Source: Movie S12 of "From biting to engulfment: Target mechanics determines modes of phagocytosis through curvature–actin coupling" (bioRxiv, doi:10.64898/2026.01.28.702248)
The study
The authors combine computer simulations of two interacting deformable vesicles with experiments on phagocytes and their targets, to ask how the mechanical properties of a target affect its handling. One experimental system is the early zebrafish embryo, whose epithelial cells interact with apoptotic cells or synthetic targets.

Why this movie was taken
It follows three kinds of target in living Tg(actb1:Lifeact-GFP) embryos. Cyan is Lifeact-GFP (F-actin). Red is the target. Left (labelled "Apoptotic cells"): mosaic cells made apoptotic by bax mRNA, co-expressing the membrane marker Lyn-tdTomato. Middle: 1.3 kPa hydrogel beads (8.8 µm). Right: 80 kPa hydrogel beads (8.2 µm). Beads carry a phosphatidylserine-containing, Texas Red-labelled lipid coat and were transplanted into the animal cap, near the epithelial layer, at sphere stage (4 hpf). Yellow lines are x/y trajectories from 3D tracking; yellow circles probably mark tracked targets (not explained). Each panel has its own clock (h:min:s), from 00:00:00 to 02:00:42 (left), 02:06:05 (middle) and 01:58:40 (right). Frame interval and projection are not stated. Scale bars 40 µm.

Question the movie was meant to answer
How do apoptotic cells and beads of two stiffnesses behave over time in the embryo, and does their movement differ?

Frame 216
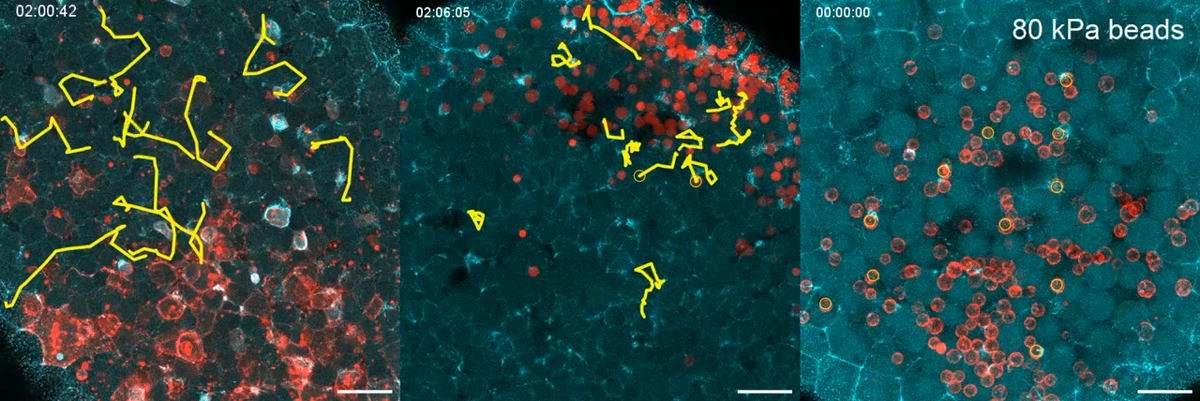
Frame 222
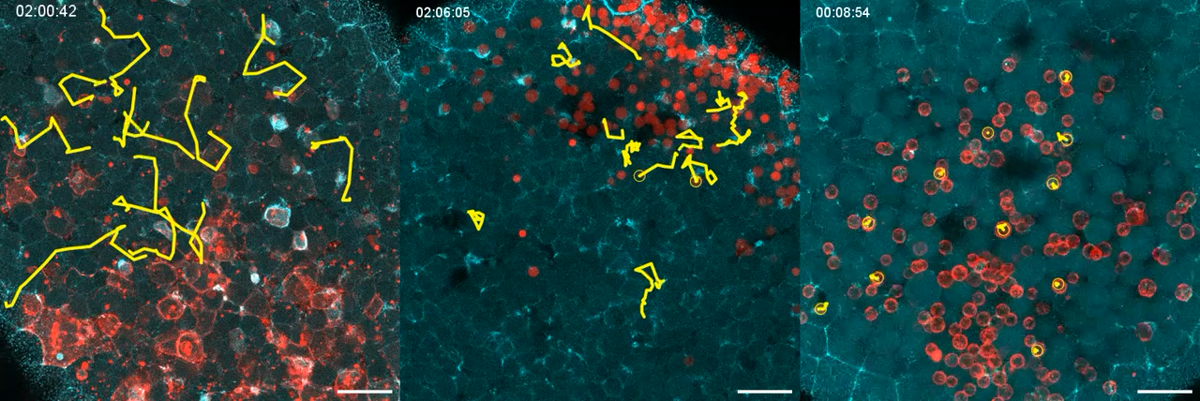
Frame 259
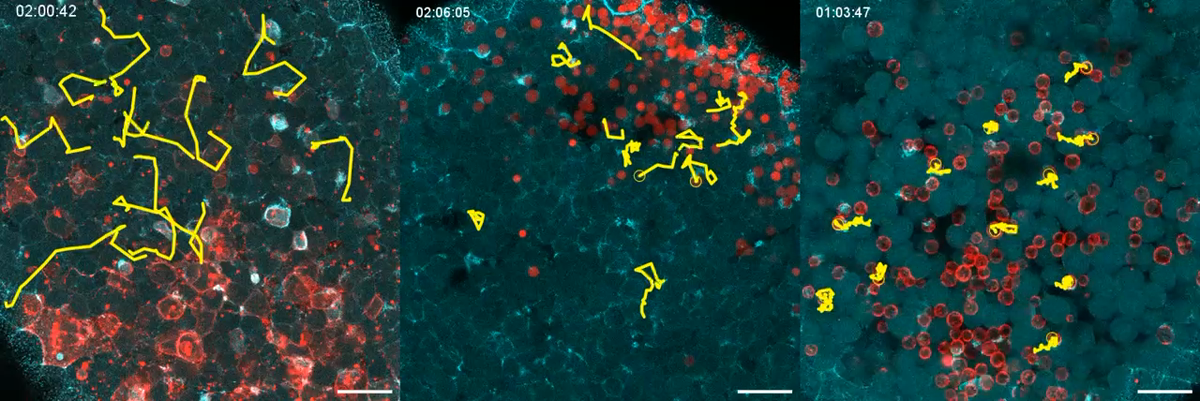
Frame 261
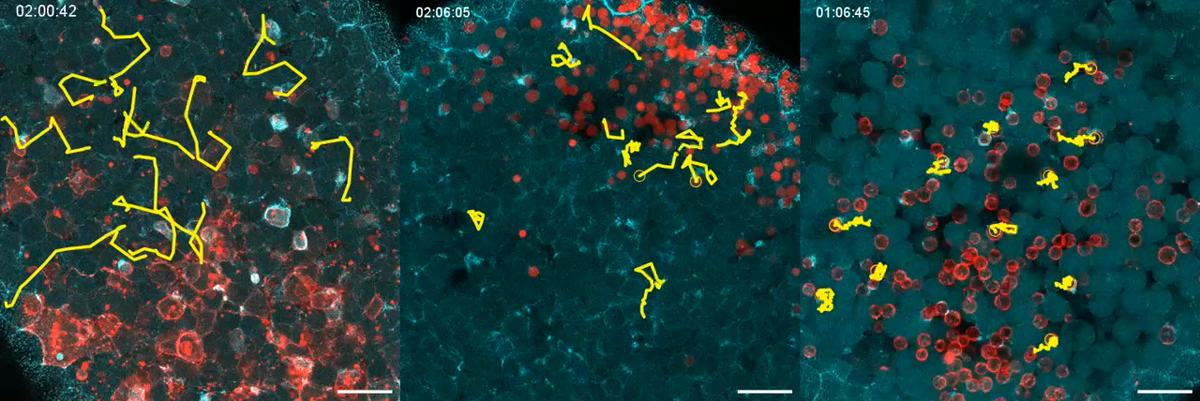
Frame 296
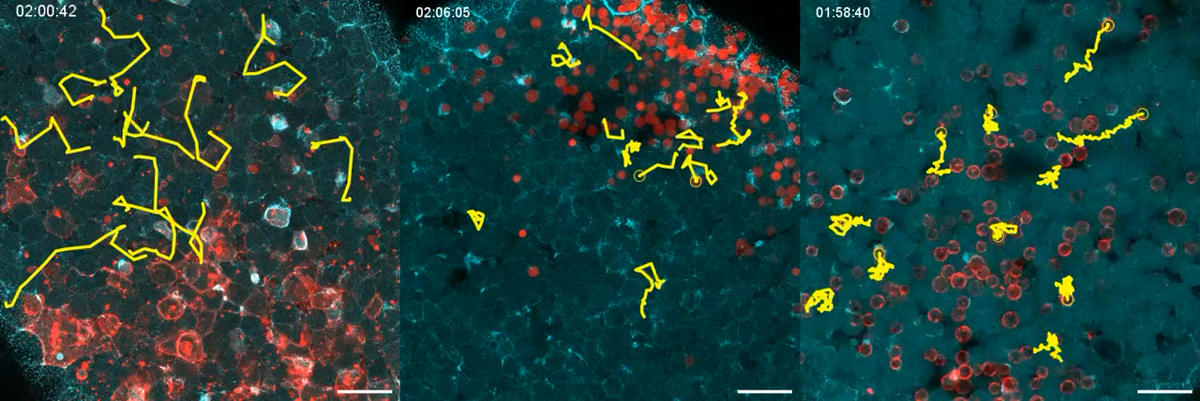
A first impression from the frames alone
Long-lived F-actin engagement with a stiff bead pair without rapid transport. Seen: dense Lifeact stays with the same bead pair, on and off, for about an hour and three quarters, changing from between the beads to one side, while the pair only creeps locally. The beads have no cortex, so this actin belongs to a cell. Inference: recognition of the phosphatidylserine coat may be separable from productive force transfer, with a stiff target producing a stalled or repeatedly failing cup or a slipping protrusion. A neighbour's own cortex or a trapped deep cell is the main alternative.

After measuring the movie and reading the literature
Actin returns to one stiff bead pair
In one fish embryo, actin from unidentified cells kept returning to one pair of touching stiff beads for about 107 minutes, but such long contacts were rare on stiff beads and commoner on soft beads in the same movie, and bead pairs in general did not attract more actin than single beads.

The tests that would settle this cannot be run here: there is no membrane label to say whose actin it is, no PS-free bead, no force readout and no depth-matched soft field.

The reader described actin staying with one stiff bead pair for about an hour and three quarters. Part of it is real, but it merges two things. The tracked bead on the outer left has Lifeact beside it in 40% of time points, the most of 11 tracked beads, with a longest bout of 31 min. Its neighbour changes and the second has moved off by about frame 264. It is one of the more mobile tracked beads and does not slow during contact.

An untracked doublet fits better. Actin is at the pair in 90% of frames from 217 to 288, about 107 min, mainly in the cleft and then mostly on the inner side. Bead by bead, outside the rim, its longest runs are only 27 and 21 min. The doublet barely moves for an hour, then goes about 28 µm outward. Two tracked beads go 22-25 µm the same way, though mean local drift is only about 7 µm, so a push on this one doublet is neither shown nor excluded.

Stiffness is an unlikely cause. Bouts of at least 31 min occur in 5 of 162 stiff tracks and 23 of 133 soft tracks. The ordering remains with an outer ring, a noise-scaled threshold and the lower image only. This meets the reader's refutation criterion except for depth, which position in the image does not match.

I first preferred the pair's shape as the cause, since Dictyostelium cups stall at the waist of two-lobed yeast. The comparison does not support that: stiff singles are engaged 7.6% of the time (47 tracks) and doublet members 9.9% (41 tracks), or 5.9% without this doublet. Nor does actin position predict direction of movement, though that measure also found nothing in soft beads.

What is seen is one long, intermittent contact. That it is a failing cup, and why it lasts, is untested; squeezed deep cells remain possible. The paper shows a stiff-bead uptake with Lifeact on the rim at 5.9 and 22.5 min (Fig. S11B), states that stiff beads are exclusively engulfed, and gives no contact times or doublets in what I read. Separation of contact from uptake is already known in this embryo from E-cadherin loss. The remainder is a small n = 1 lead.

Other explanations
1) Unrelated deep-cell actin squeezed against beads (about 25%). For: deep cells surround both pairs; no membrane label; over 55 stiff beads actin position does not predict direction (mean cosine 0.01, CI -0.14 to 0.16). Against: rim-hugging signal returning to the same doublet, brighter than nearby deep-cell borders.
2) Epithelial arm pushing stiff doublet B outward, 258-288 (about 10%). For: actin on the trailing side, as in the soft-bead push of Fig. 6A; 28 µm against about 7 µm mean local drift. Against: D and 'top' move 22-25 µm alongside; no population relation of actin to direction (which found none in soft beads either, so has no positive control); n = 1.
3) Two-lobed shape stalls the cup (about 8%). For: cleft actin; Dictyostelium precedent. Against: singles and doublets do not differ; the longest displayed single-bead contact, 61 min, begins without close neighbours.
4) Stiffness-specific stalled cup or slipping protrusion, recognition uncoupled from force (first reader; about 5%). For: low maximum speed (Fig. 6D). Against: soft beads are engaged more, 38% vs 9.5% of time, bouts of 31 min or more 23/133 vs 5/162; the ordering survives an outer ring, a noise-scaled threshold and restriction to the lower image, y>160 (26% vs 7.8%; 3/34 vs 2/129). Image position is not depth, display scaling differs, and some soft bouts are epithelial junctions. Engaged stiff beads move as much as all beads (2.5 vs 2.1 µm per 4.4 min).
5) Overlay, bleed-through or focus for the whole effect (about 2%): affects pair A, but B's bright cyan patches are free of overlay.

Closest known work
Nearest: PMC3022777 (passages opened). Dictyostelium on two-lobed budded yeast: actin at the neck, cup stalls for minutes (4 in one case), releases, retries. Same: cleft actin and return on a two-lobed target. Differs: amoeba, minutes, one joined particle. 
PMC8585483 (passages opened): macrophages squeeze hydrogel particles with much F-actin without finishing; failure is commoner on 1.4 than 6.5 kPa, opposite to a stiff-specific stall. IgG targets in vitro.
PMC13522565 (passages opened): same embryo system; F-actin remodelling still starts on contact when E-cadherin loss impairs cups, and arms still push without alpha-catenin. Contact is already shown to be separable from uptake; apoptotic cells and molecular perturbation, not stiffness.
The original epithelial-arm paper (source ref. 39; Hoijman 2021) was not found by the searches and not read. PMC12873970 and PMC12869388, earlier versions of the source, were seen only as search results.
Left as new: one long contact (about 107 min) on one doublet.

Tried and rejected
Two-bead shape as the cause: my first preference, not supported once singles and doublets were compared. Also frame by frame, engagement is 8.5% for isolated stiff beads, 9.5% with one touching, 9.4% with two or more.
Slower movement during contact: not supported. Actin pushing from behind in the population: not supported, no positive control. 
First overlay tracker stuck to old trails, replaced. Unfiltered linking gave false 119-128 min bouts from timestamp, scale bar and edges, filtered in a check. Restricting soft beads to y>160 only partly removes the epithelium problem and reduces the soft excess (soft engaged share 47% to 26%).

